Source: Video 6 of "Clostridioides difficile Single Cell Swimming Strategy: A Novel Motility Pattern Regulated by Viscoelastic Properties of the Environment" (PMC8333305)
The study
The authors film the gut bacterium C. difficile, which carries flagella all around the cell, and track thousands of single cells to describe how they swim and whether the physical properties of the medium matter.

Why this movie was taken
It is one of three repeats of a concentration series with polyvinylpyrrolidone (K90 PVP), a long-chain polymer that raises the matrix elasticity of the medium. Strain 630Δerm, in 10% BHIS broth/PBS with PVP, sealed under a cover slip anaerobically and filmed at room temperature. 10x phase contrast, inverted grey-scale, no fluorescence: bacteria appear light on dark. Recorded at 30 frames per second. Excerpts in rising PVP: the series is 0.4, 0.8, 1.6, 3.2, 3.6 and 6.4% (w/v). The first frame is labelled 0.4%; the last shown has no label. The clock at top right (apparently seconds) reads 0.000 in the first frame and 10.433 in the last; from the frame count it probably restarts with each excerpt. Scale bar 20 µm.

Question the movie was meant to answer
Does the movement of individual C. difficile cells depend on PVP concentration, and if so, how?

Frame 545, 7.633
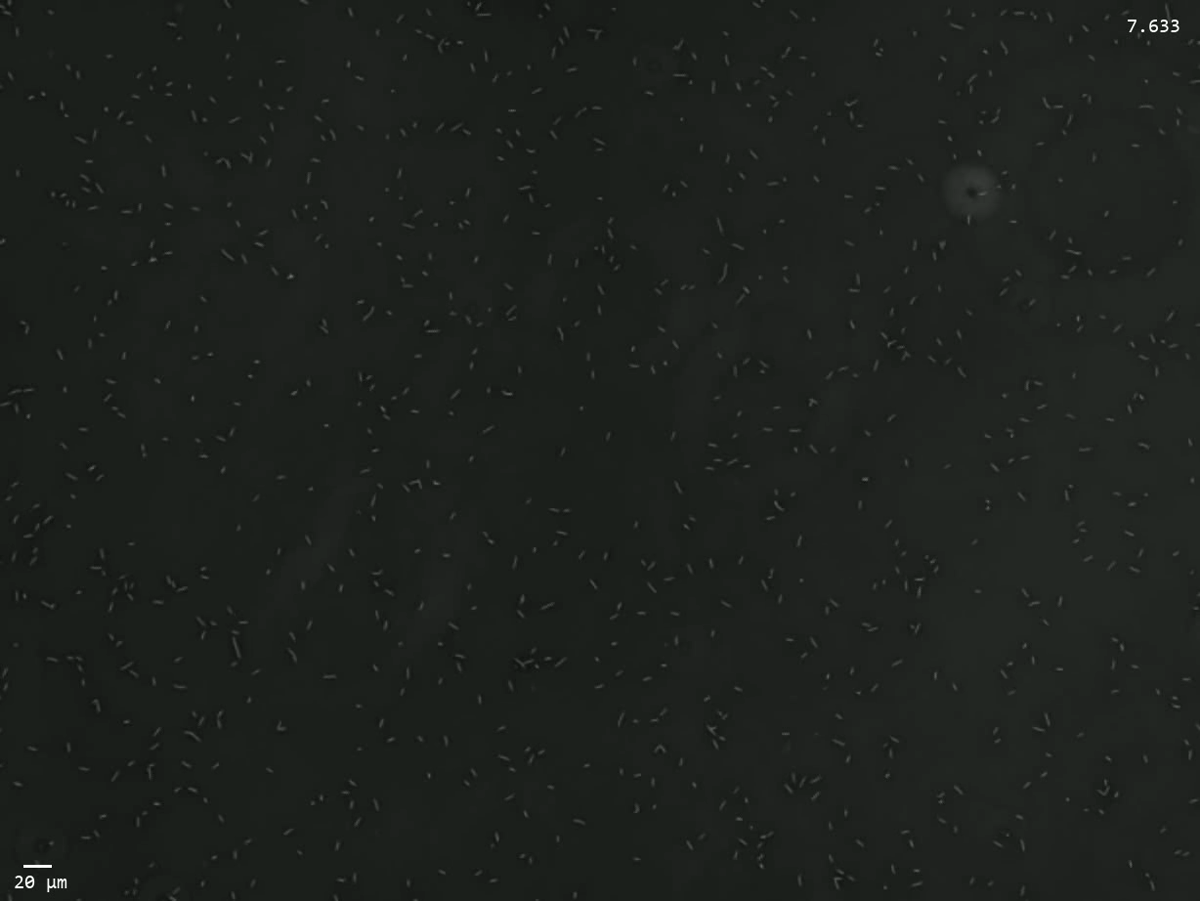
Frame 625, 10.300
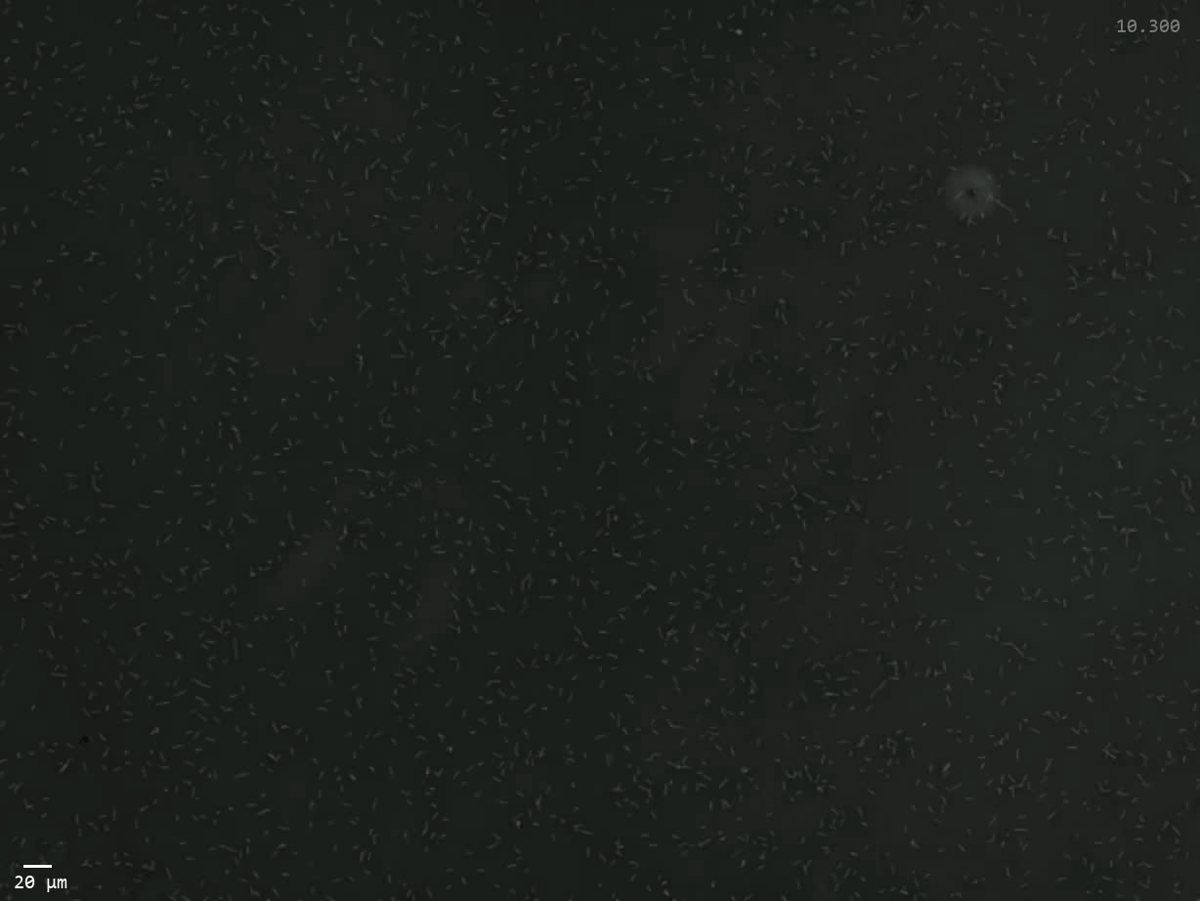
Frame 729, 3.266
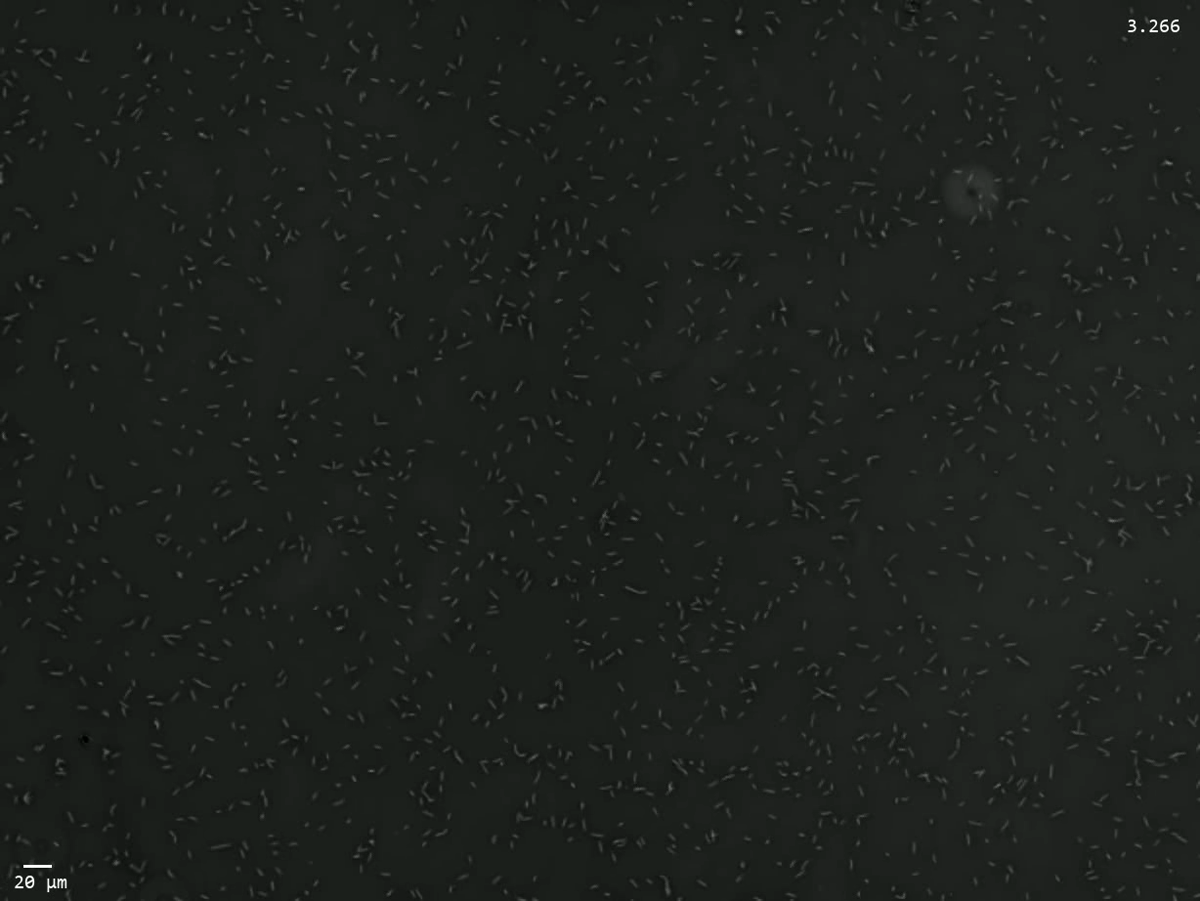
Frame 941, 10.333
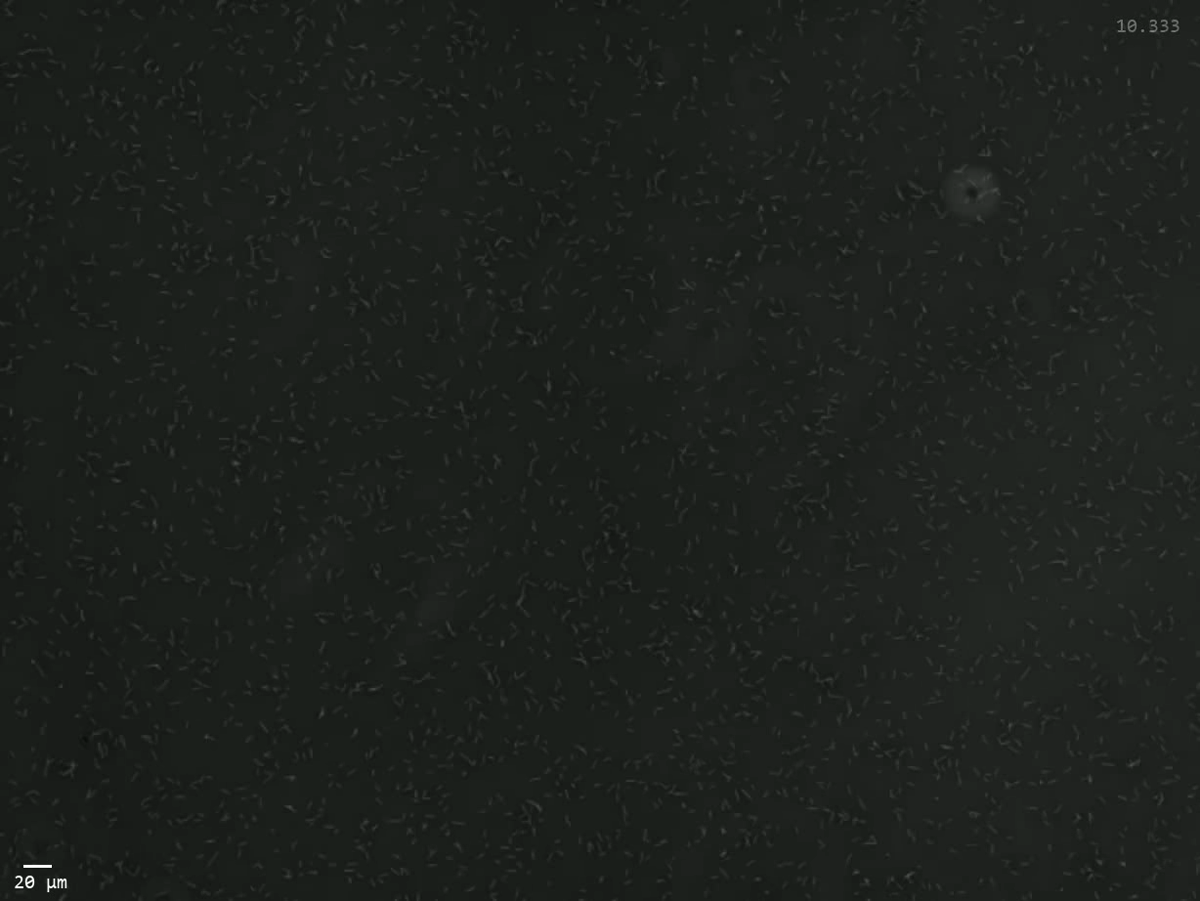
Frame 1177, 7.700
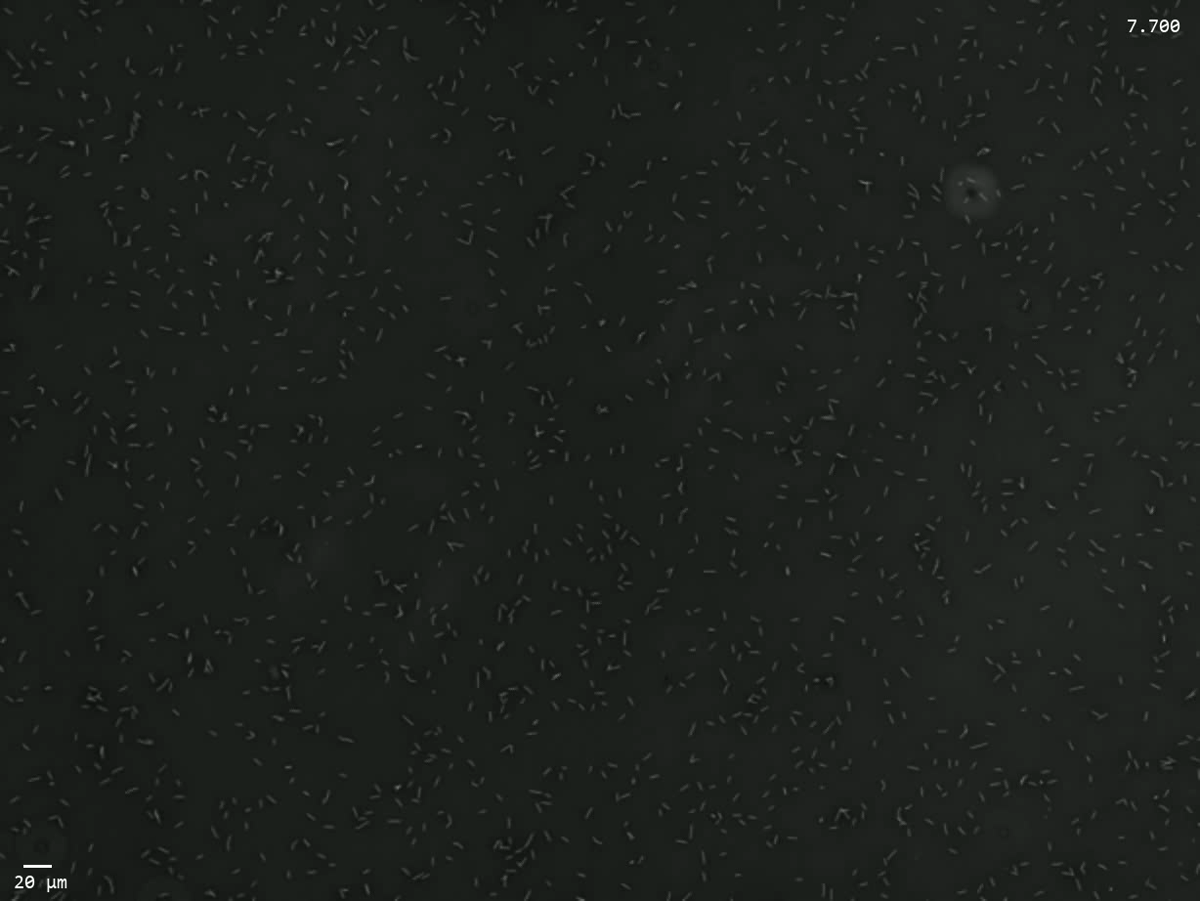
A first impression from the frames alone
Reversals at 1.6% look clocked rather than random: net displacement falls between 1 s and 2 s. Seen: rods run 5-6 µm along their own axis for about 1 s, then back along nearly the same line, out of step with their neighbours. Median displacement is 4.3 µm after 1 s but 3.7 µm after 2 s. Established: if reversals came at random with a constant rate, typical displacement should keep growing with time. A dip needs velocity that becomes negatively correlated, so run times must be narrowly distributed or alternate. Inference: the cell may have a relaxation-type oscillator, such as bundles at the two ends taking turns, a refractory time after switching, or elastic stress in the stretched polymer that favours backing up. A near-periodic rhythm is unexpected for a cell with flagella all around it. The dip is small and could be a tracking bias if far-moving cells are lost.

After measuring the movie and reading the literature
Gut bacterium reverses direction on a near-regular beat
In moderately concentrated polymer, most tracked Clostridioides difficile cells of one lab strain swim forward and back at fairly even intervals of about one second rather than at random moments, and the beat slows as polymer is added.

C. difficile carries flagella all around the cell, yet in dilute polymer it shuttles back and forth along its long axis. The first reader suspected that in 1.6% PVP these reversals are timed, because typical displacement fell between 1 and 2 s. The timing is confirmed. What keeps the time is not tested: no mutants, no glycerol film, and the no-polymer movie is sampled too coarsely to use.

Tracking reproduced the dip (4.43 to 3.82 µm), although its depth depends on which tracks survive. Velocity along the body axis swings from positive to -0.44 at 0.93 s and back to +0.23 at 2.0 s; cells are unsynchronised and immotile cells show nothing. The reversal of velocity is seen in 297 of 318 cells, against 109 of 600 simulated cells that reverse at random. Run times vary by less than 40% within 240 of 304 cells, against 24 of 444 simulated. Isolated cells show it most strongly, so swaps are not the cause.

It repeats at 0.8% and 1.6% in both replicate series, more loosely at 1.8%, and in 10 mg/ml mucin, all in strain 630Δerm. The half-cycle lengthens from 0.55-0.60 s at 0.8% (Video_5 and Video_7) to 0.93-1.44 s at 1.6%. At 3.2% PVP or 20 mg/ml mucin the oscillation is gone. Speed jumps after each reversal and then declines until the next.

A dead time filling half of each run is too loose to explain 1.6%; one filling about 70%, or a narrow interval distribution, comes close, and these cannot be told apart. Elastic recoil is a poor sole cause, since more polymer delays reversal and long runs are not repaid. A refractory or accumulating switch slowed by load is the favoured inference; a bundle or energy state running down is close behind. The beat is noisy: 64 of 304 cells are irregular, and at 1.8% only 78 of 158 are regular. Below 0.8% the rhythm cannot be judged.

The paper reports the back-and-forth pattern and fewer turnarounds with polymer. Its figures give 10 s totals or speed around selected turnarounds, with some evenly spaced bursts in Fig. 4B and less even ones in Supp. Figs 5 and 6. The nearest precedent is the polar motor of Vibrio alginolyticus, with a refractory period and oscillating autocorrelation. Caulobacter intervals barely change in polymer. What remains new is a polymer-tuned, quasi-regular reversal in a peritrichous cell, not found in eight searches. Decisive tests: full-rate films without polymer, glycerol controls, and switching mutants.

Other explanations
1. Identity swaps or track loss: predicts weakening in isolated cells; the signal is stronger there. Under 5% for the rhythm; survivorship does alter its measured strength and the dip depth.
2. Random (Poisson) reversals: predicts 109/600 cells with such troughs, found 297/318; 24/444 with low CV, found 240/304. Under 2%.
3. Long dead time plus a short random wait, no oscillator: fits nearly as well. About 40%; not separable here.
4. Elastic recoil of polymer: predicts readier backing up as elasticity rises and correlated successive strokes. The beat slows and vanishes with more polymer; residual correlations of successive runs are slightly negative (-0.22 duration, -0.12 length), about what demeaning short series gives. About 10% as main cause; the deciding no-polymer movie was not testable.
5. Confinement or tethering: mean squared displacement keeps rising after the plateau; duration is more regular than length (CV 0.22 vs 0.32). About 5%.
6. Bundle or energy state running down within each run: fits the falling speed. About 20%; overlaps with rival 3.
7. Stage vibration or flow: ratios 0.80-1.48, immotile cells flat. Excluded as the cause.

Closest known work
PMC4640873 (opened, passages read), nearest: Vibrio alginolyticus, single polar flagellum; dwell times peaked at 0.27 and 0.37 s, refractory period, oscillating autocorrelation, first-passage model. Same: short-time inhibition of reversal, non-Poisson timing. Left as new: a cell with flagella all around it, low within-cell variation, and an interval that lengthens with polymer.
PMC4302598 (opened, passages read): Caulobacter in PEG, intervals of order 1 s, little changed by polymer. Here they lengthen.
PMC7522084 (opened, passages read): peritrichous E. coli swimming forward and backward; no reversal-interval distribution in the passages read.
PMC10098170 (opened by keyword only, no match for turnaround, reversal, run time, interval or periodic): C. difficile velocity and nutrients.
PMC7326100 (not opened, abstract opening): E. coli reversal without motor switching.
PMC8440544 (not opened, abstract opening): load inhibits E. coli motor switching.
PMC8333305: source paper.

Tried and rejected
No-polymer movie (Video_1): 41, 61, 50, 4 and 32 movers in five strains (R20291 not tracked), within-cell CV 0.66-0.96 and no usable oscillation. Taken alone this looks random, but runs of about 0.5 s are close to the 0.133 s step and movers are few, so it is uninformative rather than negative.
0.4% PVP (CV 0.69-0.82), 0.8% in the main series (0.66), and mucin 2.5 and 5 mg/ml (0.78, 0.53) also look less regular; reversals there are near the sampling limit, so a loss of rhythm cannot be told from poor sampling.
The main series at 0.8% differs from the replicates (0.30 vs 0.55-0.60 s), so the polymer trend rests on Video_5 and Video_7.
3.2% intervals are censored and not used. Mucin 40 mg/ml was not tracked. Long-short alternation and elastic payback not supported. An earlier within-cell CV of 0.22 without calibration was replaced by the counts against matched simulations.

